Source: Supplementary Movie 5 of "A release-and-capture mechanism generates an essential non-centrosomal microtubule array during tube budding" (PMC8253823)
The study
The authors examine how microtubules are organised in epithelial cells of the salivary gland placode, the patch of cells that forms the salivary gland tube in the living Drosophila embryo. They use live imaging and laser cutting, among other methods.

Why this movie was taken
It is one of a set of laser-cutting movies, with cuts in placodes of different stages and in other epidermal cells. Here, stage 12 placodal cells of a Jupiter-GFP Patronin-RFP embryo are filmed. Jupiter-GFP (green) binds microtubules; Patronin-RFP (magenta) labels Patronin, a protein that binds microtubule minus-ends. Left panel: Jupiter-GFP; middle: Patronin-RFP; right: both combined. Between frames 2 and 3 a Ti-sapphire laser (800 nm) is focused on the apical region of a longitudinal (apical-basal) microtubule bundle to sever it. Frames are 1.13 s apart; the printed clock runs from 0.00 to 23.73 s. The scale and the exact cut position are not given. The large dark area is not identified.

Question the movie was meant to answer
Does the Jupiter-GFP or Patronin-RFP signal change after the laser cut, and if so, where and when?

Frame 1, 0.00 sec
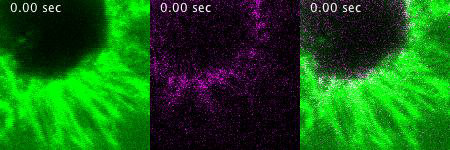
Salivary gland placode cells are columnar epithelial cells that bend inward to form a tube, and each carries microtubules running along its apical-basal axis. In this and many other epithelia, such microtubules are non-centrosomal: their minus-ends are held near the apical cortex, where Patronin (CAMSAP in vertebrates) caps and stabilises them, while plus-ends mostly grow basally. The arrays can support cell shape, bear load and guide transport as the apices constrict.

Before the cut, the arrays are intact. Jupiter-GFP marks long, thick bundles that fan out from the edge of the signal-free region and run deep into the cells, with paler cytoplasm between them; they are brightest and most crowded near that edge, where narrowed apices would bring neighbouring bundles together. Patronin-RFP is noisy but enriched in a band along the same edge and falls off along the bundles. This polarity suggests the edge is the apical surface and the dark region is probably the space it faces, perhaps the invagination pit.

The laser will sever one bundle near its apical end. If minus-ends are anchored there, the cut should separate a Patronin-bearing stub from a basal remainder with unprotected ends, testing whether the bundle recoils, depolymerises or recovers, and whether Patronin moves to the new ends.

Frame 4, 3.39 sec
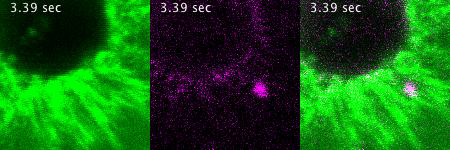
The cut has opened a local break in the microtubule array a short way basal to the apical surface, about two spot-widths from the dark space, and a compact, intense Patronin-RFP-channel spot is already there in the first post-cut frame (2.26 s). Jupiter-GFP falls by about a third in a rounded patch the size of the spot, interrupting the bundles that crossed it, and has only begun to recover at 3.39 s. This fits severing and local depolymerisation, although laser bleaching of Jupiter-GFP would also darken the patch. Bundles on either side persist with almost no displacement, so the array has neither collapsed nor visibly recoiled.

Patronin binds minus-ends, so cytoplasmic Patronin may be capturing the new minus-ends that cutting creates on the basal fragments. However, the spot reached its full brightness within one frame interval, with no visible build-up, so laser-induced autofluorescence is a serious alternative. The apical Patronin band was already fading before the cut, probably through bleaching, so its dimming is not evidence that Patronin moved from there to the cut.

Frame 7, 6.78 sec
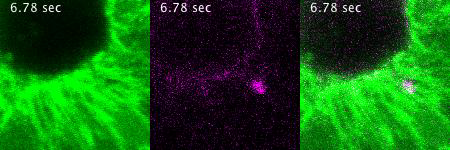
The cut site is partly recovering its microtubule signal rather than unravelling. Jupiter-GFP is low at the spot, in a gap that shrinks from 4.52 to 6.78 s, when more than half of the initial loss has been regained; what remains is a narrow weak zone on the apical side of the spot. Microtubule regrowth, exchange of bleached Jupiter-GFP or neighbouring bundles shifting into the gap could each fill it. Bundles basal to the cut remain, so no wave of depolymerisation is evident.

The Patronin-RFP-channel spot stays at the lesion and shifts only slightly apically, no more than tissue drift could explain. It does not grow or spread along the bundle; it shrinks a little and loses about a fifth of its signal between 3.39 and 6.78 s. The uncut apical Patronin band, thinner but still visible, fades over the same seconds, so bleaching probably accounts for much of both losses. Patronin bound to new minus-ends could persist like this, but so could a laser-induced autofluorescent scar.

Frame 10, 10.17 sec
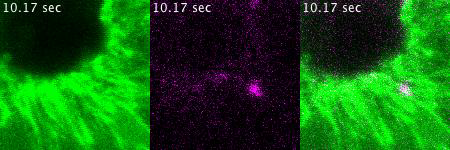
About 8 s after the cut, the damaged site has reached a near-steady state, with neither further breakdown nor full repair. The Patronin-RFP-channel spot persists with only frame-to-frame fluctuations in size and brightness. By 10.17 s it has moved slightly together with the nearby apical edge, so the source seems held within the cell rather than diffusing freely. Patronin bound to severed microtubules would behave this way, but so would a laser scar.

Jupiter-GFP overlaps most of the spot but has stopped rising there, staying a little below its surroundings, with a faint weak zone on the apical side. The gap has not widened. Basal bundles remain long and fan-shaped, which argues against extensive loss of the array; turnover of a few cut microtubules could be hidden among intact neighbours.

The apical Patronin band goes on dimming gradually, on stretches near the cut and far from it alike. That pattern fits bleaching rather than transfer of Patronin to the cut, since the spot gains no lasting signal.

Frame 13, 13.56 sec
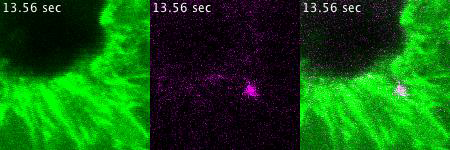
The lesion is still in a steady state about 11 s after the cut: the damaged site neither spreads nor clearly resolves. The Patronin-RFP-channel spot stays compact and about as bright through 13.56 s, and drifts slightly sideways along the apical surface. Neighbouring Jupiter-GFP bundles shift a similar small distance the same way, so tissue motion probably carries the spot, rather than transport along a microtubule. Patronin on severed ends and a laser scar would both be carried like this.

Jupiter-GFP still surrounds and overlaps the spot, with no widening gap or basal retreat of bundles. The clearest microtubule change is in cells to the side of the cut, where the crowded apical signal thins and separates into distinct bundles. Those bundles stay long, so a slightly different plane through the moving tissue is likelier than depolymerisation spreading from the cut, though local remodelling is possible. The apical Patronin band is faint and patchy and still declining slowly, while the spot holds its signal.

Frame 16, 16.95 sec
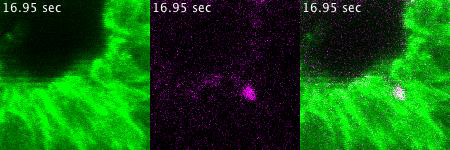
About 15 s after the cut, Jupiter-GFP at the lesion has come back to the level of the surrounding bundles, so the break in microtubule signal is no longer distinguishable. Regrowth, exchange of bleached Jupiter-GFP or bundles moving into the site could each have filled it. The cell neither clears the Patronin-RFP-channel spot nor builds it up further: the spot rounds up slightly and shifts a very small distance basally, with no tail along a bundle, so there is still no sign of Patronin spreading or being transported. Whatever the source, it outlasts the loss of Jupiter-GFP: either Patronin stably bound to severed ends or a laser scar.

The surrounding tissue also moves. The apical edge of part of the fan draws back from the dark space, and the bundles there look broader, with paler cytoplasm between them, while a cell on the adjoining side keeps a distinctly rounded apex. Because this includes places away from the cut, tissue movement through the focal plane is likelier than microtubule loss starting at the lesion. The apical Patronin band stays faint but present, so the apical pool has not been emptied.

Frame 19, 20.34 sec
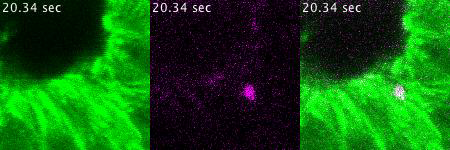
The lesion remains in its steady state about 18 s after the cut: the Patronin-RFP-channel spot keeps its position, size and brightness through 20.34 s, apart from small changes in outline, and Jupiter-GFP there stays level with its surroundings. Known Patronin behaviour, stable capping of minus-ends, fits this persistence, but so does a laser scar, so the added time does not separate them.

The microtubule array is still long and polarised. Basal to the apical surface, some Jupiter-GFP bundles in the fan beside the cut look slightly crisper by 19.21–20.34 s, with paler cytoplasm between them. The change is small, and movement through the focal plane explains it more simply than loss and regrowth of microtubules.

Patronin also remains at uncut apices: a faint line follows the adjoining cells' apical side, and the band near the cut briefly forms a clearer arc at 18.08 s before turning patchy. At 19.21–20.34 s a faint Patronin streak also runs basally from the band, well away from the cut and roughly in line with the bundles, so some Patronin may sit along bundles or cell sides. The band's overall level hardly changes, so there is no evidence of apical Patronin moving to the lesion.

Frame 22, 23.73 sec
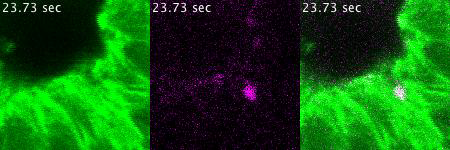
The lesion's Patronin-RFP-channel spot, present in the first post-cut frame, still sits near the apical surface 21 s later. It is dimmer than at first, having lost about a quarter of its signal in the first seconds, but has since held steady, without spreading along the bundle. This fits Patronin quickly capturing and stably capping new minus-ends on the severed microtubules, but a laser scar remains possible. The same cut in embryos without Patronin-RFP would help separate them.

Jupiter-GFP covers the spot at about the same level as its surroundings, and long bundles persist basal to it, so the cut triggers no visible collapse of the array. Regrowth of individual cut microtubules cannot be resolved among their neighbours.

In the adjoining cells, the apical outline bulges slightly toward the dark space, and paler cytoplasm becomes clearer behind a dense apical microtubule zone by 22.60–23.73 s. Tissue movement or a focal shift probably explains this. Faint Patronin foci stand out along these uncut apices at 23.73 s, so their apical pool persists.

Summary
Salivary gland placode cells carry non-centrosomal microtubules along their apical-basal axis, with minus-ends at the apical side, as shown in earlier placode work [PMC4064686]. At 0.00 s, Jupiter-GFP shows long bundles fanning basally, while Patronin-RFP is enriched along the edge facing the dark space, which fits that polarity.

After the cut between 1.13 and 2.26 s, Jupiter-GFP drops by about a third in a rounded patch a short way below the apical surface, and a compact spot in the Patronin-RFP channel fills the same place. Jupiter-GFP regains more than half of the loss by 6.78 s, pauses, and matches its surroundings by about 16 s; regrowth, Jupiter-GFP exchange or neighbouring bundles could explain this. The spot loses about a third of its signal by 7.91 s, then recovers slightly and holds steady to 23.73 s without spreading. Long bundles remain basally, so the array does not collapse.

The spot and neighbouring cells drift sideways together by 13.56 s, so tissue motion carries it. Later changes in bundle sharpness and apical outline probably reflect movement through focus.

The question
Yes, both signals change, at the cut site and by the first post-cut frame (2.26 s). Patronin-RFP gains a bright spot that remains through 23.73 s. Jupiter-GFP shows a clear local loss that fills in over about 14 s, with no bright spot of its own and no loss of the whole array. The loss fits severing, but bleaching by the laser would look similar, so severing itself is not directly resolved.

The spot fits Patronin binding newly made minus-ends; Patronin captures and stabilises existing minus-ends in the fly oocyte [PMC4943857]. In the companion movies, a cut aimed at a microtubule-free area of epidermal cells leaves no such spot, while cuts through bundles in a stage 11 placode and through a spindle do, and those spots fade. That favours a microtubule-dependent signal. Full brightness within one frame, and a noisy control in different cells, leave a laser-induced scar possible.

The apical Patronin band fades steadily from before the cut, near and far from it alike, as bleaching would. It is not visibly emptied into the spot.

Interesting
First, the bundles show no obvious recoil or basal retreat after the cut; neighbouring bundles hardly move. Crosslinking, or minus-ends stabilised quickly, could hold the basal fragments. Confidence is low, because neighbouring bundles may hide a severed one. Sparse microtubule labelling, faster imaging and cuts after Patronin depletion would test this.

Second, between about 8 s and the end the spot keeps its signal while the apical band loses roughly a further quarter. Continued Patronin recruitment could offset bleaching at the cut, but a slowly bleaching scar would look the same. Confidence is low, since the brightest parts of the spot reach the display limit. Bleaching the spot and watching for recovery would separate these.

Third, apical Patronin looks uneven, with patches and short basal prongs at 0.00 s, a faint streak running basally at 19.21–20.34 s and separate foci in adjoining cells at 23.73 s. Minus-ends may cluster at particular apical sites. Confidence is low to moderate, given noise and focus changes; en face imaging with junction and medial apical markers would locate them.

Fourth, an adjoining cell shows a clearly rounded apex by 11.30–12.43 s, hinted at as early as 3.39 s, and the adjoining outline bulges toward the dark space by 23.73 s. Local loss of apical support or a contractile response to damage could cause this, but a focal shift is likelier. Confidence is low. Volumetric imaging with membrane and myosin markers, compared with uncut and sham-irradiated placodes, would distinguish them.

